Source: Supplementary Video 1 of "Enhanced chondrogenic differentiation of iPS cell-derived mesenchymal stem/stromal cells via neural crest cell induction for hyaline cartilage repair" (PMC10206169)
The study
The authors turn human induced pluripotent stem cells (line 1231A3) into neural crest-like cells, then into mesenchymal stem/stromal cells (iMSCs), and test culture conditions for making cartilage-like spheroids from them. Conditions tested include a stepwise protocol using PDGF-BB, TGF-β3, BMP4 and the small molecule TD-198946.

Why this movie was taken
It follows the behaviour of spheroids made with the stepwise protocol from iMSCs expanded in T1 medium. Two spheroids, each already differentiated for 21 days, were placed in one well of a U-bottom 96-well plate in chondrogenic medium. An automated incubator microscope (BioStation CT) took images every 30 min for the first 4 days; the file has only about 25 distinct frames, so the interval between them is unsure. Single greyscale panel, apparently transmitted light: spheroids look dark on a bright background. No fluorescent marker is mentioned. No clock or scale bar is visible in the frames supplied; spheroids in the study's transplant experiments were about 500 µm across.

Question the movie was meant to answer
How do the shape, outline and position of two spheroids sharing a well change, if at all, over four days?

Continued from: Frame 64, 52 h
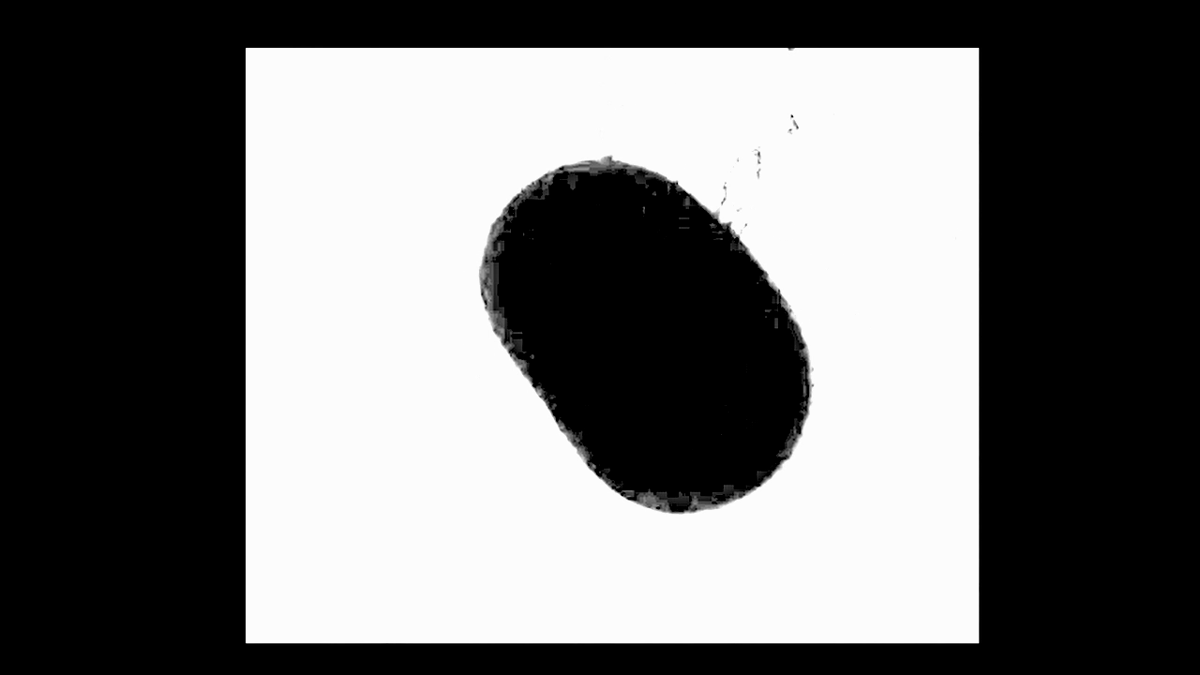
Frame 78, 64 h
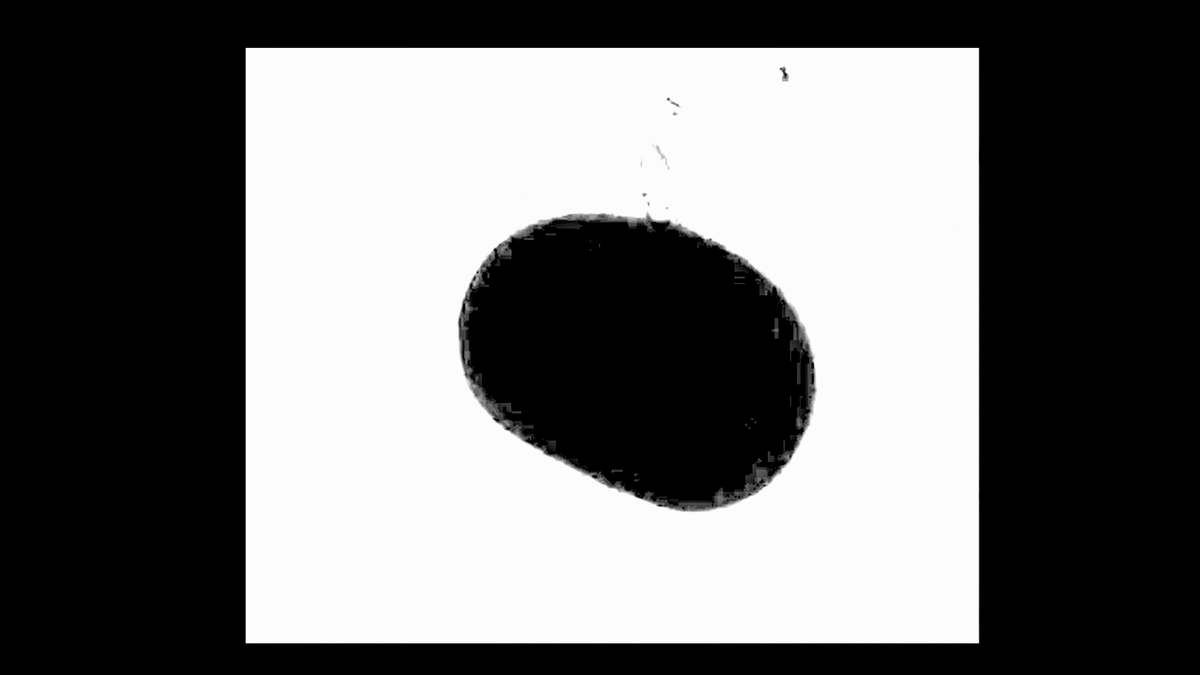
The fused tissue continues to round. The body shortens by about 3%, mostly by 60 h, and widens by about 3%, lowering the length-to-width ratio from about 1.46 to 1.37. Shortening matched by widening fits rounding rather than overall compaction, although tilt could contribute. With the notch gone, a tense skin of surface cells probably acts on the whole body, deforming matrix-rich lobes that yield slowly. Rounding is uneven: the fibre side bows clearly outward, while the old junction opposite is only just convex, perhaps where merging was less complete.

The body rocks slightly one way, then the other, before swinging about 40° between 60 and 64 h. The fibres turn with it, and their anchor keeps its relative position along the body, arguing against surface slip. A distant speck is also displaced in that last step, so part of the accompanying shift belongs to the field or well; a disturbance at that moment favours passive turning over cell-driven rotation. The small bump no longer stands out; it may have flattened or turned out of profile.

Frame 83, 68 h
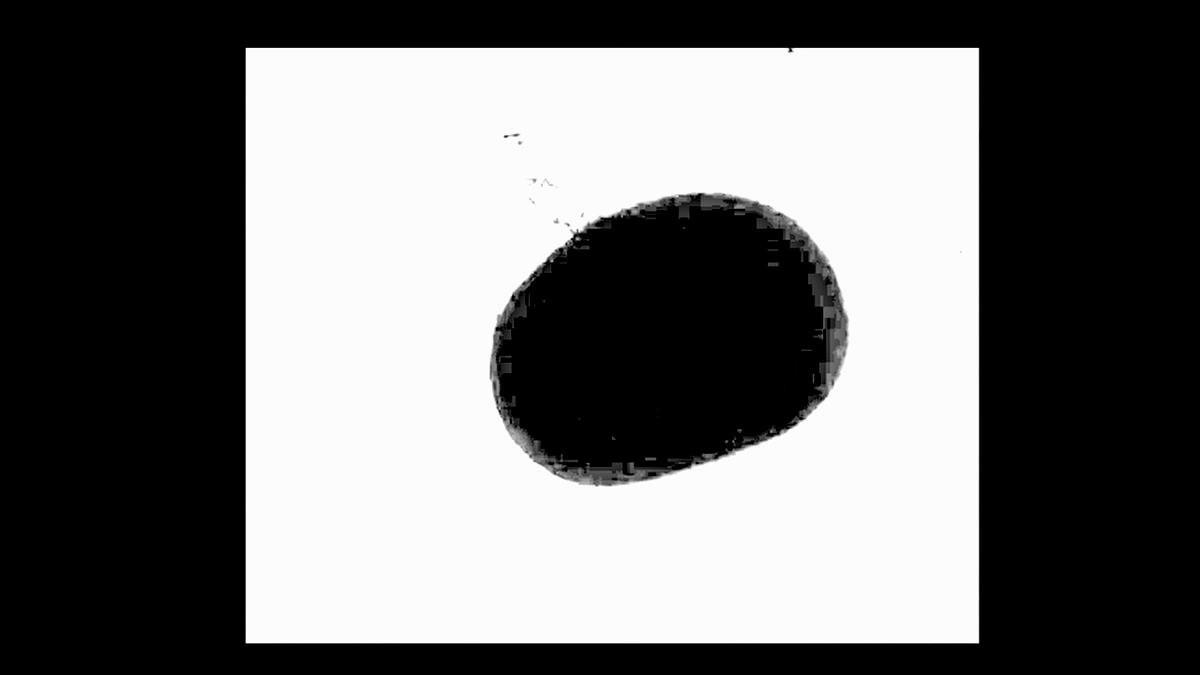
The fused tissue mainly turns as one body, while its shape changes too little to measure over these 4 h. Its length falls by just under 1% and its width holds, leaving it about 1.35 times as long as wide. The old junction opposite the fibres is still nearly straight. A softer outline than at 64 h adds uncertainty, so this small step fits a rounding that is slowing gradually and need not mean that it stopped. A tense surface layer probably still loads the matrix-rich lobes, but with curvature now more even, it has less leverage to deform them.

The body swings about 45° and shifts by roughly a tenth of its length. The fibres swing by about 40°, and their anchor stays just over a third of the way along the body, so the surface again moves with the core rather than slipping over it. A distant speck shares only the part of the shift away from the old junction side, so a field or well displacement may explain that part, but not the turn. Passive rolling in the curved well remains likeliest.

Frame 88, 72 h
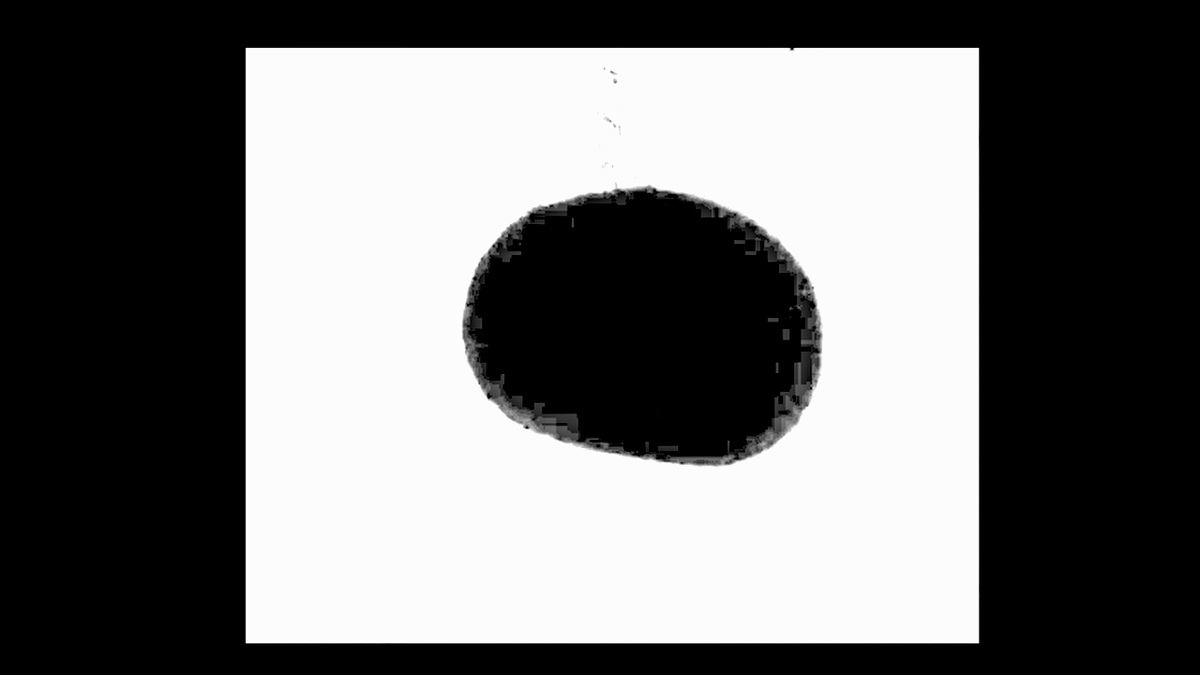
The fused tissue rounds by an amount close to the limit of measurement while staying mechanically one body. Its length falls and its width rises by about 1% each, so it is now about 1.33 times as long as wide; the old junction opposite the fibres is still almost straight. Both changes are in the rounding direction, so the tissue is probably still yielding slowly. The driving curvature is weakening as the outline evens out, and elastic, matrix-rich lobes may also be resisting more. Four hours of change this small cannot distinguish the two or show that an equilibrium has been reached.

The body turns about 30° and shifts by rather less than a tenth of its length. The fibres swing by the same angle, and their anchor stays just over a third of the way along the body, so the surface still turns with the core. A distant speck hardly moves, so the tissue itself probably rolled or slid in the well, most likely passively. A small bump now shows beside the anchor, but on the side nearer the old junction. The earlier bump lay on the other side of the fibres, so this is a different surface feature coming into profile.

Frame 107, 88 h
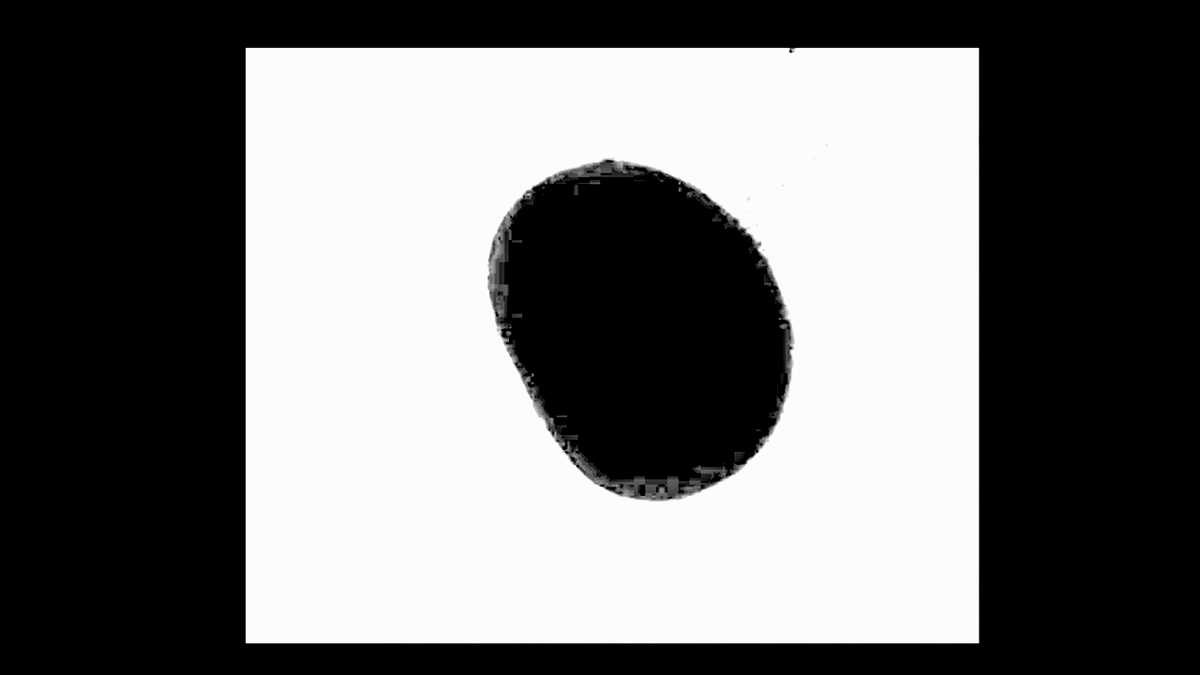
The fused tissue keeps rounding over these 16 h, but slowly. It shortens by about 3% and widens by about 2%, taking the length-to-width ratio from about 1.33 to 1.27. Any one 4 h step would be hard to measure; together they show that shape has not yet reached a plateau. The old junction opposite the fibres is still nearly straight. Surface tension probably continues to deform the matrix-rich lobes, with less leverage as the outline evens out. Elastic resistance may add to the slowing, and the silhouette cannot show whether matrix is still being added inside.

The body slides sideways by nearly a tenth of its length by 76 h and mostly back by 79 h. It turns by only about 5° up to then, and by about 45° in the same direction by 88 h, pivoting almost on the spot while a distant speck stays put. The fibres and the roughened surface at their anchor swing round with it by a broadly similar angle, so there is again no clear slip of surface over core. The fibres become fainter, probably tilting out of focus, though some may have broken off. Passive rolling in the well remains likeliest, but slow cell traction is not excluded.

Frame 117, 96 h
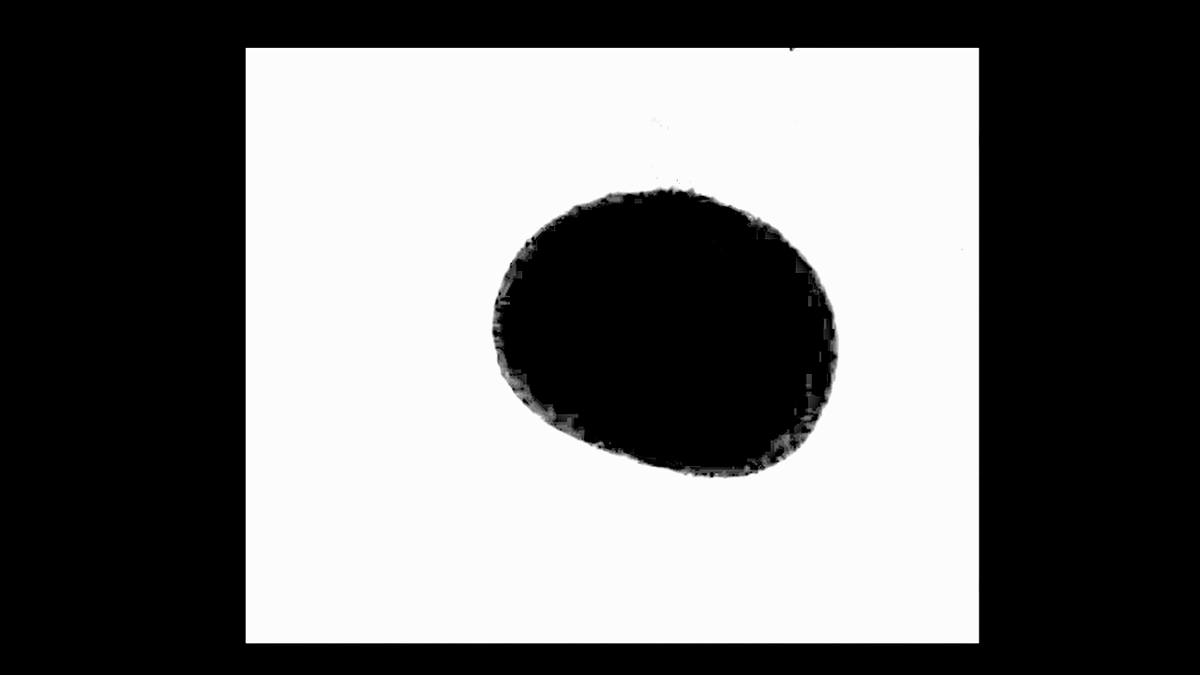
The fused tissue ends the four days as one cohesive, blunt oval, about 1.25 times as long as wide. It shortens and widens by less than 1% each in these last 8 h. The ratio still edges down, from 1.27 to 1.25, close to the limit of measurement, so rounding has become very slow without demonstrably stopping. The old junction opposite the fibres remains nearly straight. Surface cells and matrix filled the notch mostly within 48 h; rounding of the whole body has taken longer and is incomplete. Weaker surface curvature, viscous or matrix resistance and elastic balance could each explain the slowing, and the outline cannot choose between them. Nor can it show whether the two cell populations or their matrices have mixed inside.

The body reverses its turn: it swings back by about 10° by 92 h and a further 35° by 96 h, undoing nearly all the rotation made between 79 and 88 h. It shifts by less than a tenth of its length while a distant speck stays put. Such back-and-forth turning favours passive rocking in the curved well over steady cell-driven rotation. Faint fibre traces and the rough anchor swing round with the body, so some strands probably remain attached.

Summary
Two 21-day cartilage-like spheroids became one cohesive tissue. Neighbouring microtissues generally fuse by surface adhesion, followed by cell movement, contraction and matrix remodelling that widen the neck; matrix-rich mesenchymal spheroids fuse slowly, passing through elongated forms [PMC7387529]. Here, a neck about a quarter of a lobe's diameter at 0 h reached roughly 60% by 12 h, three-quarters by 20 h and nearly 95% by 36 h, with no pause. By 48 h the junction was almost level. Rounding of the whole body continued, slowing smoothly: the length-to-width ratio was 1.90 at 8 h, 1.50 at 48 h, 1.33 at 72 h and 1.25 at 96 h. It was still falling slightly at the end, so no plateau was shown.

From 8 h, when focus first sharpens, length fell by about a quarter and width rose by about an eighth. If the tissue is roughly round in cross-section, its sharp outlines imply a nearly constant volume, within about 3%, so compaction cannot explain the change. Surface tension probably drove fusion against resisting matrix; the unlabelled silhouette shows neither forces nor molecules. The body also turned and slid in the well, often reversing, probably passively.

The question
The movie clearly answers how outline and position change for this one pair. The spheroids begin as two round bodies joined by a narrow neck (0 h), become a peanut shape (24 h), then a capsule with one shallow dent (44 h), and end as a blunt oval (68 and 96 h), not a sphere. They come together early, then turn back and forth and shift by up to about a tenth of their length as one body.

It answers only partly whether they truly fuse. Turning together without bending at the neck supports a mechanical bond, but the dark interior hides cell mixing and matrix continuity. In other chondrogenic spheroids, 7- and 14-day pairs kept visible internal boundaries when followed for 24 h [PMC13579038]. The 25 distinct frames fit 4 h steps only if they span the full four days, so exact rates remain uncertain.

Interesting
Fusion appears to have two tempos: the notch fills by about 48 h, while the tissue stays oval much longer. Yet the length-to-width ratio follows one smooth decay from 8 to 96 h, with a time constant near 60 h. One slow relaxation, whose geometry fills the notch first, may be enough; a mobile surface over stiffer matrix is the alternative. I am confident of the shape change, less so of the cause. A longer recording would show whether the oval is a resting shape. Blebbistatin, mild collagenase and stiffness measurements could separate contraction from matrix resistance.

Rounding is lopsided: the fibre side bows outward, while the opposite junction stays nearly straight from 48 to 96 h. Local differences in adhesion or matrix could cause this, though viewing angle may contribute. I am moderately confident. Differently labelled spheroids, cleared and stained for collagens I and II, would show it in three dimensions.

Fibres stay tethered beside the old junction and turn with the tissue, vanishing when focus shifts and fading late. They could be matrix strands, cell processes or trapped lint. I am fairly sure they are attached, but not what they are. Actin, collagen and nuclear staining would identify them, and cutting them would test whether they affect fusion or turning.

